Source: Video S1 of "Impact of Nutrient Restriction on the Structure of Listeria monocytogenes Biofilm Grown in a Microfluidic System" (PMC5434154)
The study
The authors grow biofilms of two Listeria monocytogenes strains from pork slaughterhouses and cutting facilities, Lm76 and Lm132, in full-strength or 10-fold diluted BHI broth, in static plates and in a BioFlux microfluidic system, and compare the biofilms.

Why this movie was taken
It follows biofilm growth in full-strength BHI, the rich medium. The text gives the strain as Lm76; the caption does not name it. Bacteria were left for 4 h at 30°C without flow to attach, then medium was run at 0.05 Pa shear stress (50 µl/h) for 24 h. Time-lapse phase contrast, greyscale, no stain or fluorescent marker. The methods give a 10X objective and one picture every 10 min; the caption says 24 h in total, played at 16 frames per second. There is one view, with "BHI" printed in the wide horizontal band; black arrows were added by the authors. No clock or scale bar is visible in the frames seen, and flow direction is not stated.

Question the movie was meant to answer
How do the bacteria in the chamber look and behave over time in rich medium under flow?

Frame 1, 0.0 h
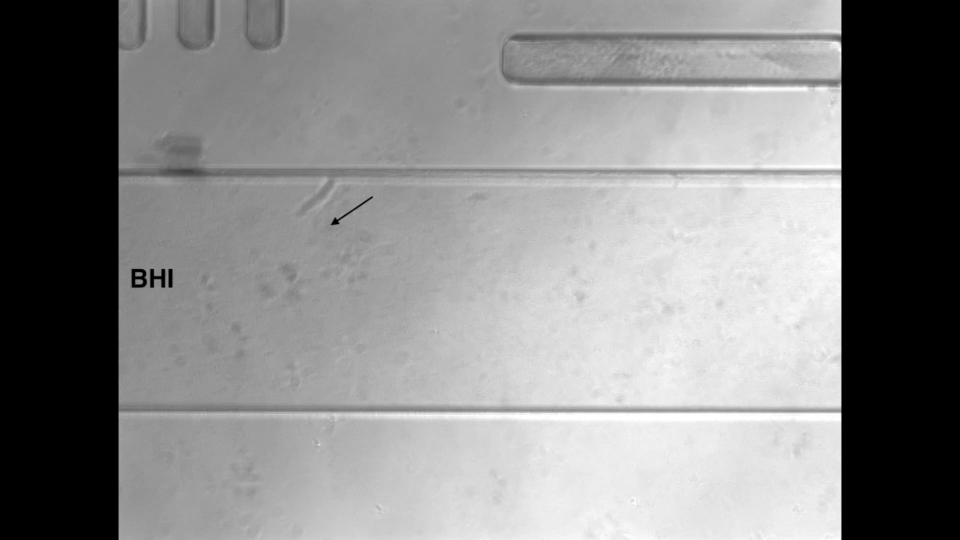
Listeria monocytogenes, a short Gram-positive rod about 1–2 µm long, is at the start of surface colonisation, before any continuous biofilm has formed. The wide band between the two long walls is the flow channel, where cells left for 4 h in still broth at 30°C could settle and stick. In other work, flagella, which this species makes at 30°C and below, often help that first contact, and later growth builds a community held by proteins, extracellular DNA and probably teichoic acids. Flowing BHI feeds attached cells generously while its gentle shear carries away loosely held cells and daughters. The film asks what structure results from that balance of division, adhesion and loss in rich medium.

At present the channel carries only a faint, uneven grain and scattered, blurred spots, with no chains, clusters or mat that can be assigned to bacteria. Contrast comes only from refraction, and single rods are barely resolvable at 10X, so a sparse founder population is probably present but cannot be counted. Similar spots lie outside the channel, so many are likely marks in the device. The authors' arrow points into open channel near a wall, where no distinct bacterial structure is yet evident.

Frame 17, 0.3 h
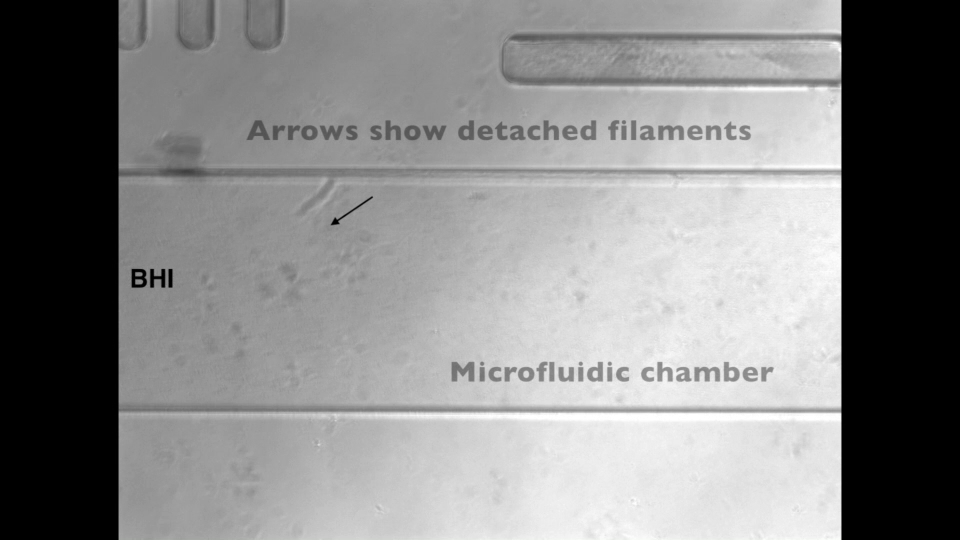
The Listeria population shows no visible change: no new clusters, threads or mat appear, and the faint spots in the channel keep their places. The same picture is still on screen while the captions come up, so this stillness carries no information about growth or attachment. Even over 20 real minutes little would be expected, because in other work Listeria in rich broth near 30°C takes roughly an hour to double, and a few extra rods would be hard to detect at this magnification.

The authors' new label says the arrows mark detached filaments, presumably bacterial threads that flow pulls loose, but no detachment is visible yet. An oblique streak near the arrow touches the channel wall. It is far longer than one rod, so it could be an anchored bundle or a flaw in the device.

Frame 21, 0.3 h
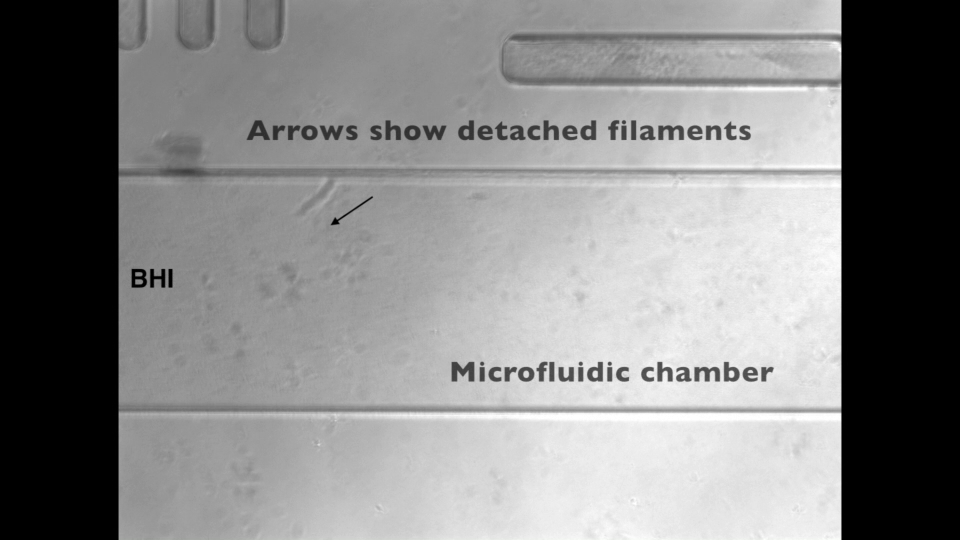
The Listeria population does not visibly change over this interval, which is shorter than the stated 10 minutes between pictures. Only the authors' lettering darkens. The faint spots, the channel texture and the oblique streak at the wall all stay in place, and no thread has come loose beside the arrow. Any attached rods may be taking up nutrients and elongating, but so little growth would be invisible at this magnification.

The stillness therefore says almost nothing about how firmly cells are attached or whether they have begun dividing. The streak's nature also remains open, since its lack of movement fits either a firmly anchored bundle or a mark in the device.

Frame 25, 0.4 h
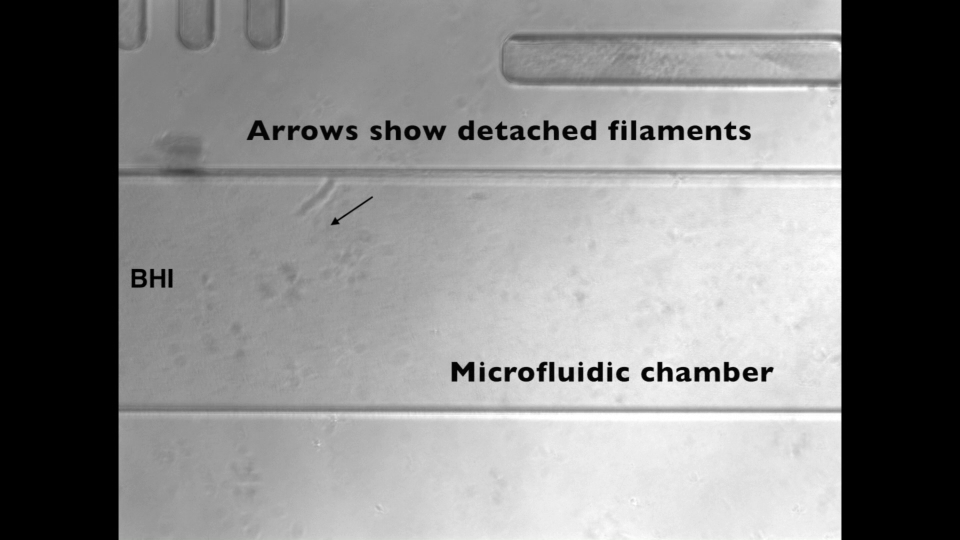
The Listeria population again shows no visible growth, attachment or loss. The coarse channel spots, the small mark at the wall and the oblique streak keep their places, while the authors' lettering finishes darkening.

By now a second picture has replaced the opening one, so the coarse structures have kept their places between two separate exposures. Only the finest grain differs from the opening, and at this contrast that could be camera noise or cells drifting past. One such comparison gives no measure of doubling time or of how well founders resist the shear. Any rods that settled during the 4 h without flow are presumably still scattered singly or in small groups, too few to form a visible mat, and no filament has yet detached near the arrow.

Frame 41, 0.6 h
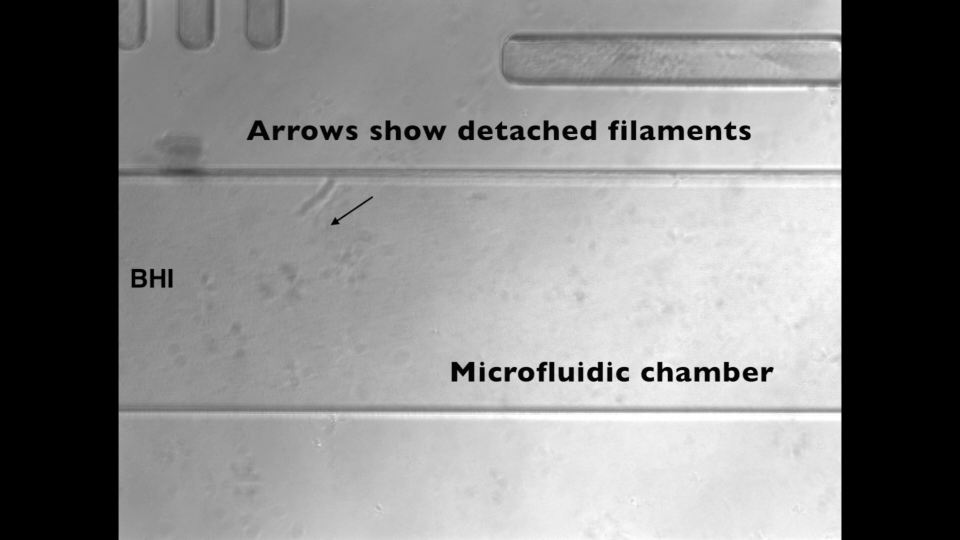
The Listeria population still shows no resolvable growth, and no filament has come loose: the larger spots, the oblique streak and the clear channel near the arrow all persist. Slight changes in shading and sharpness affect the channel and the surrounding device alike, so they reflect illumination or focus rather than biofilm.

Those changes do suggest that the film has moved from a held picture to separate exposures, so the stillness now carries a little more weight. Coarse structures that keep their places between exposures are probably fixed to a surface, whether they are attached bacteria or device marks. The fine grain in the channel varies too faintly to tell drifting cells from noise.

Any attached rods are probably taking up BHI nutrients and elongating, with some perhaps dividing, but scattered pairs of daughters would not stand out at 10X until they built up into clusters or chains.

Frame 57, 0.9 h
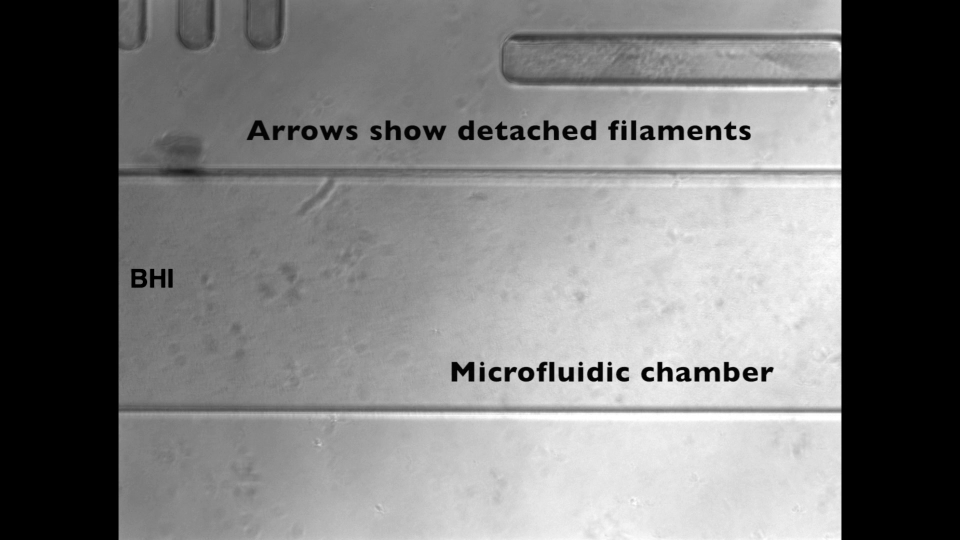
The Listeria population still shows no resolvable growth or loss. The coarse spots and the oblique streak at the wall stay in place, and the slightly crisper grain in the channel comes with a darkening of the whole device, so it cannot be read as new cells.

The authors' arrow vanishes as the whole picture darkens. Its absence therefore looks like a gap in the labelling and does not mean that a filament has left. Nothing distinct lay at the arrow's tip before it disappeared, and nothing has changed there now, so the film gives no evidence yet that bacterial threads are adrift.

With roughly one doubling time elapsed at most, attached rods may be dividing, still too sparsely to show.

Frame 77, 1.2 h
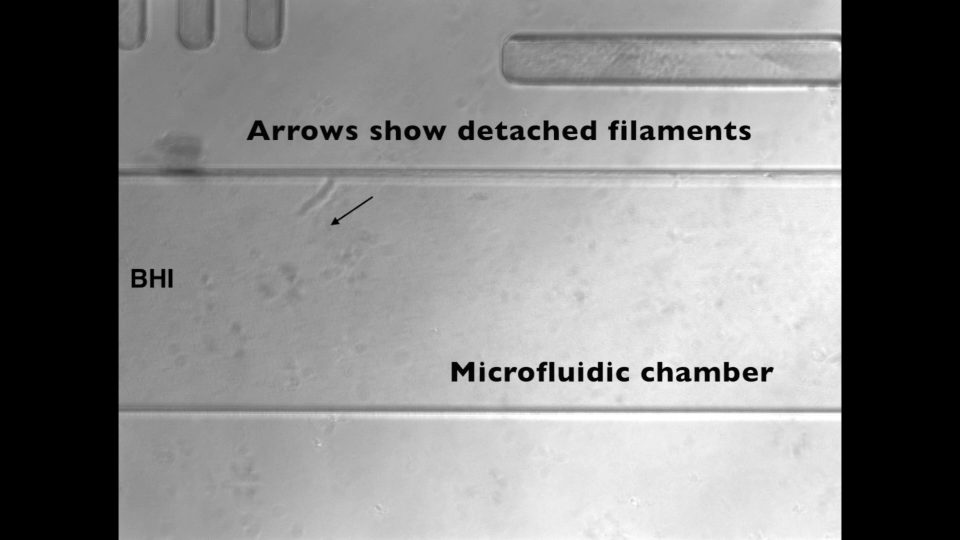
The Listeria population still shows no resolvable growth, and no thread visibly comes loose. The coarse spots in the channel and the oblique streak at the wall hold their places. The spots look slightly fainter, but so do marks outside the channel, so this is a focus or lighting change and not cells being washed away.

The authors' arrow has returned to exactly the same place as the picture regains its earlier brightness, pointing into open channel just beyond the streak's free end, where no distinct filament can be made out. The motionless streak does not look like a detached thread, so the arrow probably marks a place where filaments will matter later.

Attached rods have probably had time for about one division, with some daughters lost to the flow, so a sparse layer could double and remain invisible at 10X.

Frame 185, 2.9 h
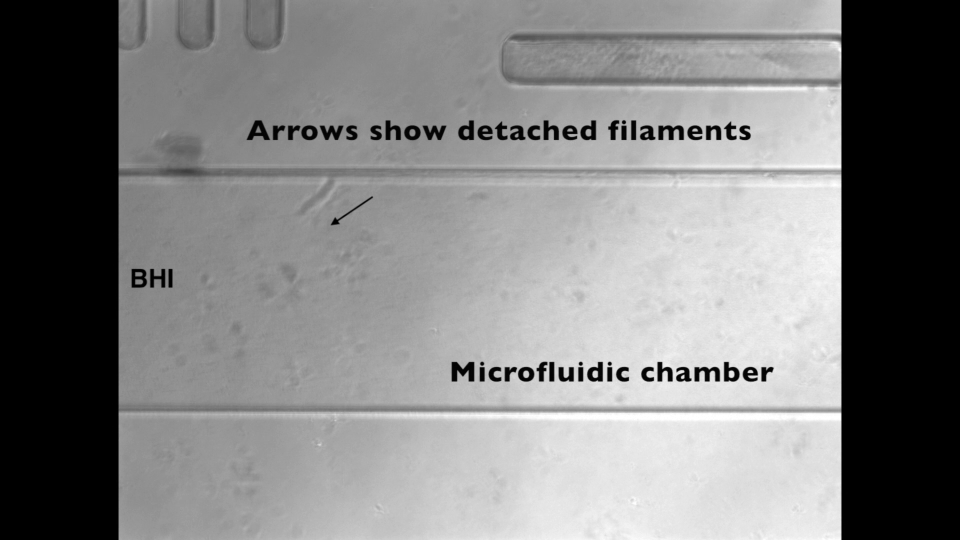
The Listeria population still forms no resolvable clusters, chains or mat after another 1.7 hours. The coarse channel spots and the oblique streak neither grow nor move, and the slight softening of the fine grain also affects the device outside the channel, so it does not show loss of cells.

New pictures keep arriving through this stretch, so the absence of change is a real observation. Founders doubling about hourly would have divided once or twice more, and a well-retained, dense layer should be starting to roughen the channel floor. Its absence suggests that founders are very sparse, still lagging as they adjust to flow, or losing many daughters to the shear. The film cannot separate these.

The arrow has stayed on the same featureless spot throughout, so it may announce where filaments will appear later.

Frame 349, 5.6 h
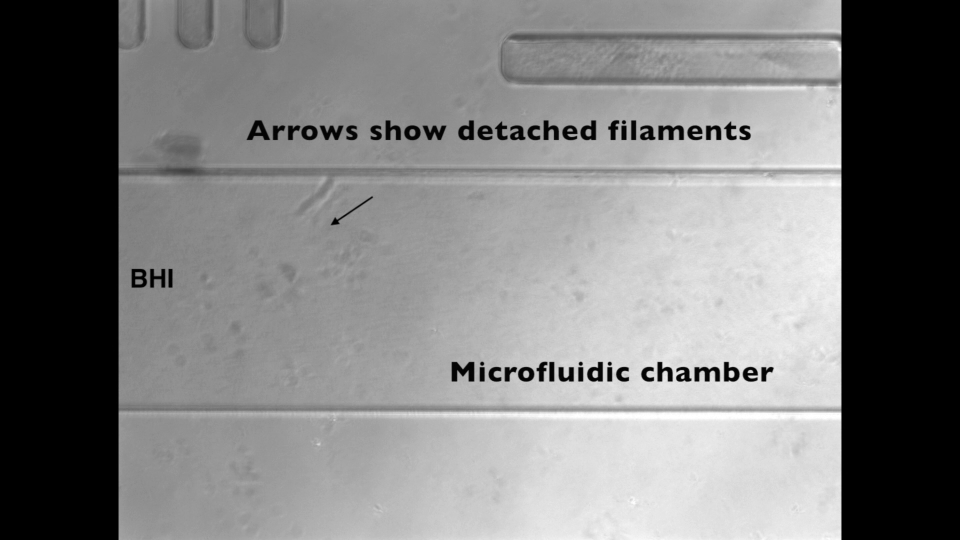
The Listeria population still builds no resolvable cluster, thread or mat. At most, the fine grain between the coarse spots looks slightly more streaked along the channel, which would suit cells or thin chains lining up with the flow. The difference is no larger than the flicker between exposures, so I would not call it growth. The coarse spots and the oblique streak have neither enlarged nor shifted in over 5 labelled hours in rich broth. Growing microcolonies should have expanded by now, so these are more likely device marks than bacteria, and the earlier suggestion that the streak is an anchored bundle is weaker.

Five hourly doublings would turn each founder into about thirty cells if every daughter stayed. Probably founders are few, growth is slower than that, or the shear removes many daughters before matrix can hold them. Growth as a thin, low-contrast layer could also escape detection at 10X. No filament has visibly detached at the arrow.

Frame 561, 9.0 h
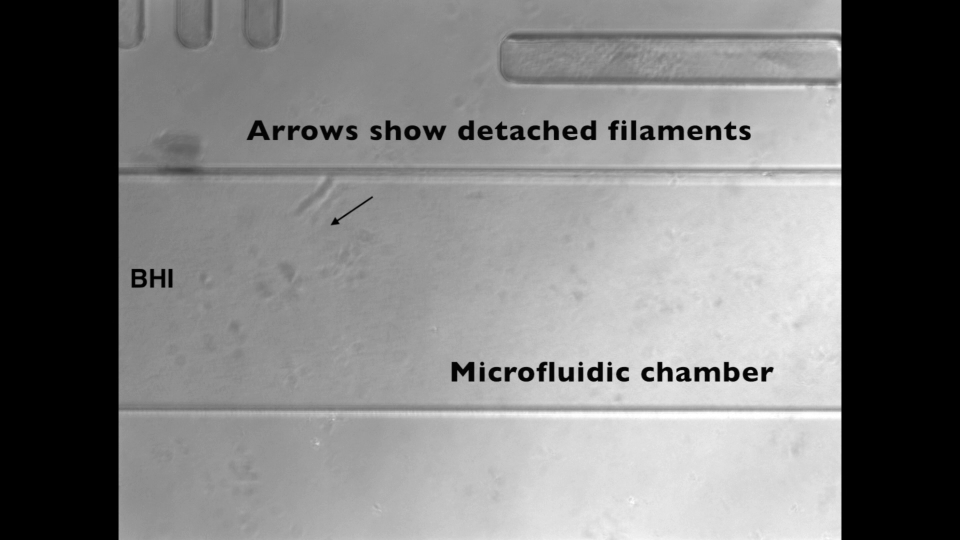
The Listeria population still shows no resolvable growth, attachment or loss: no cluster, thread or mat has appeared, and the coarse spots and oblique streak are unchanged. The fine grain looks smoother than before, but only within the usual flicker, so the streaking along the channel noted earlier did not build up and gives no evidence of cells or chains aligning with flow.

One picture is held for about the last 50 labelled minutes, but separate pictures filled the hours before it, so most of the elapsed time is real. Founders doubling about hourly could each have left several hundred descendants. Either founders were very few here, growth is slower than that, or division and retention nearly balance loss, leaving a layer too thin for 10X phase contrast. No filament has visibly detached.

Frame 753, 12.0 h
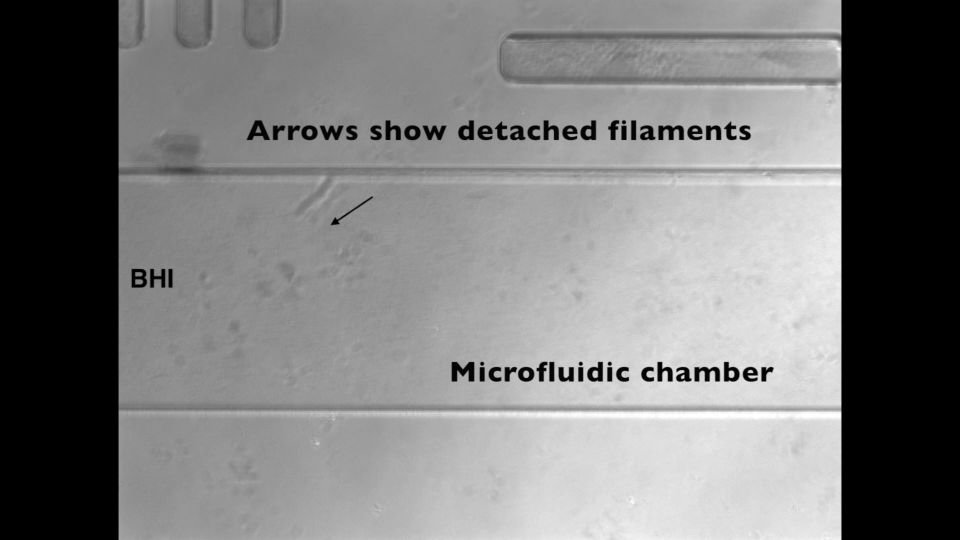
The Listeria population again shows no resolvable growth, attachment or loss. The coarse channel spots, the oblique streak and the small irregularities along the wall keep their size and place, while the fine grain shifts only within its usual flicker. No thread has come loose at the arrow.

In other work, Listeria under flow can build networks of elongated, knitted chains around ball-shaped microcolonies, and threads from such a network would be natural candidates for detached filaments. Nothing here yet resembles that source, so threads would have to come from chains too thin to resolve at 10X or arrive from elsewhere in the channel.

Separate pictures have kept arriving, and the view stays the same. A sparse population losing most of its daughters to the shear would look just as still, so growth rate remains unmeasured.

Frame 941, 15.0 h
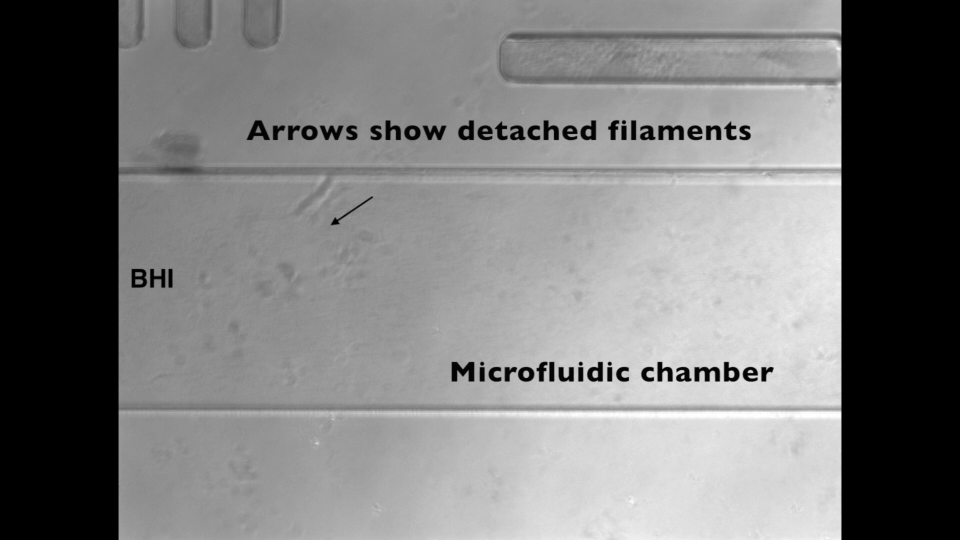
The Listeria population shows no clear growth, attachment or loss over these three labelled hours. The coarse channel spots, the oblique streak and the wall irregularities keep their size and place, and no thread comes loose at the arrow. At most, faint lines along the channel begin to stand out beside the arrow and in mid-channel toward the far end. They are too weak to separate from the slow focus drift that also alters the fixed spots.

Sparse colonisation this late is less surprising than the rich broth suggests. In another strain under flow in full-strength BHI at 25°C, only a few isolated cells were attached after 24 h and no microcolonies formed, perhaps because motile cells that fail to attach are washed away (PMC4686886). The same could apply here, although strain and temperature differ. A thin, low-contrast layer of cells is also possible at 10X, so this stillness does not show that the bacteria are inactive.

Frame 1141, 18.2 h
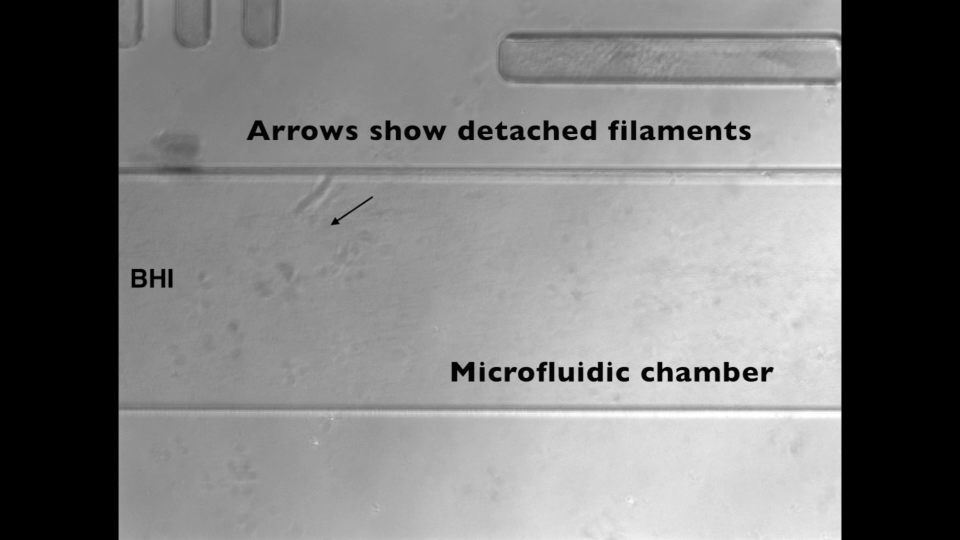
The Listeria population now shows its first resolvable biofilm: thin threads lying along the channel. From about 16 to 18.2 h one set darkens in mid-channel toward the far end, and a fainter set appears close to the wall, on both sides of the first arrow and just beyond the oblique streak. The coarse spots, the streak and the device outside the channel do not change in this way, so a focus shift cannot explain it.

The threads reappear in nearly the same places from picture to picture, so they are held to the surface somewhere along their length. Chains merely carried past in the medium would not repeat like this. They are probably chains of rods whose daughters stayed joined after division and were drawn out by the flow. Growth in place and capture of cells from upstream could both thicken them, and the film cannot separate these.

The threads occupy only small parts of the channel, and none visibly breaks away at the arrow. They come late, which fits few founders or poor retention of daughters.

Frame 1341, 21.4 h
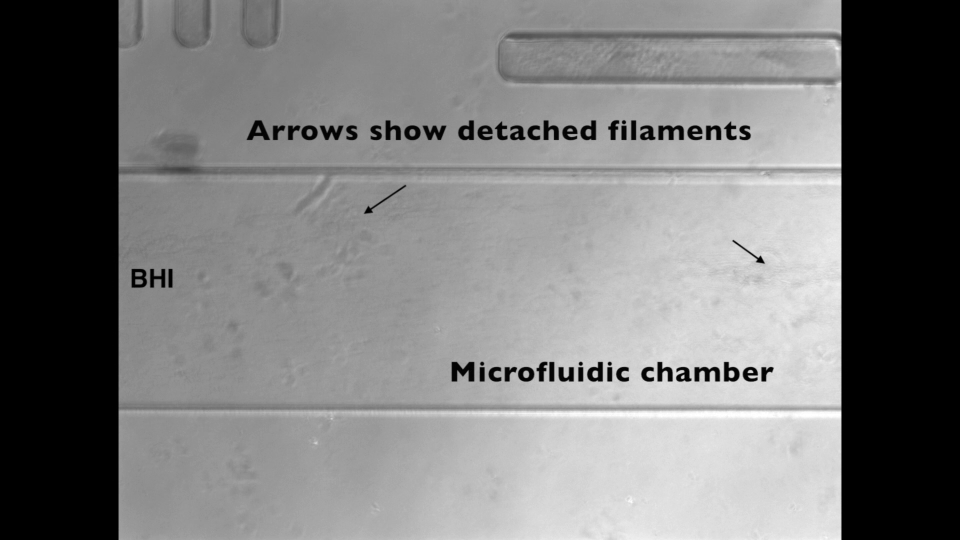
The Listeria threads in mid-channel are growing into a loose, wavy tangle. Over about three labelled hours they spread toward the far end of the channel and become darker and more twisted there, while nearby fixed spots and walls barely change. Division within the chains, or capture of chains arriving from elsewhere, could thicken the tangle; the film cannot separate these.

The authors' second arrow marks this tangle as detached filaments, yet it persists from picture to picture. Its threads creep slowly away from the "BHI" end, by far less than one channel width, while the fixed spots beside them stay still. This suggests chains tethered or snagged on the surface that drag is stretching and pulling along, with flow probably running from the "BHI" end. I see no thread actually break away.

The fainter threads by the wall near the first arrow also persist, and from about 20 h new ones appear near the "BHI" label. Most of the channel still lacks a mat.

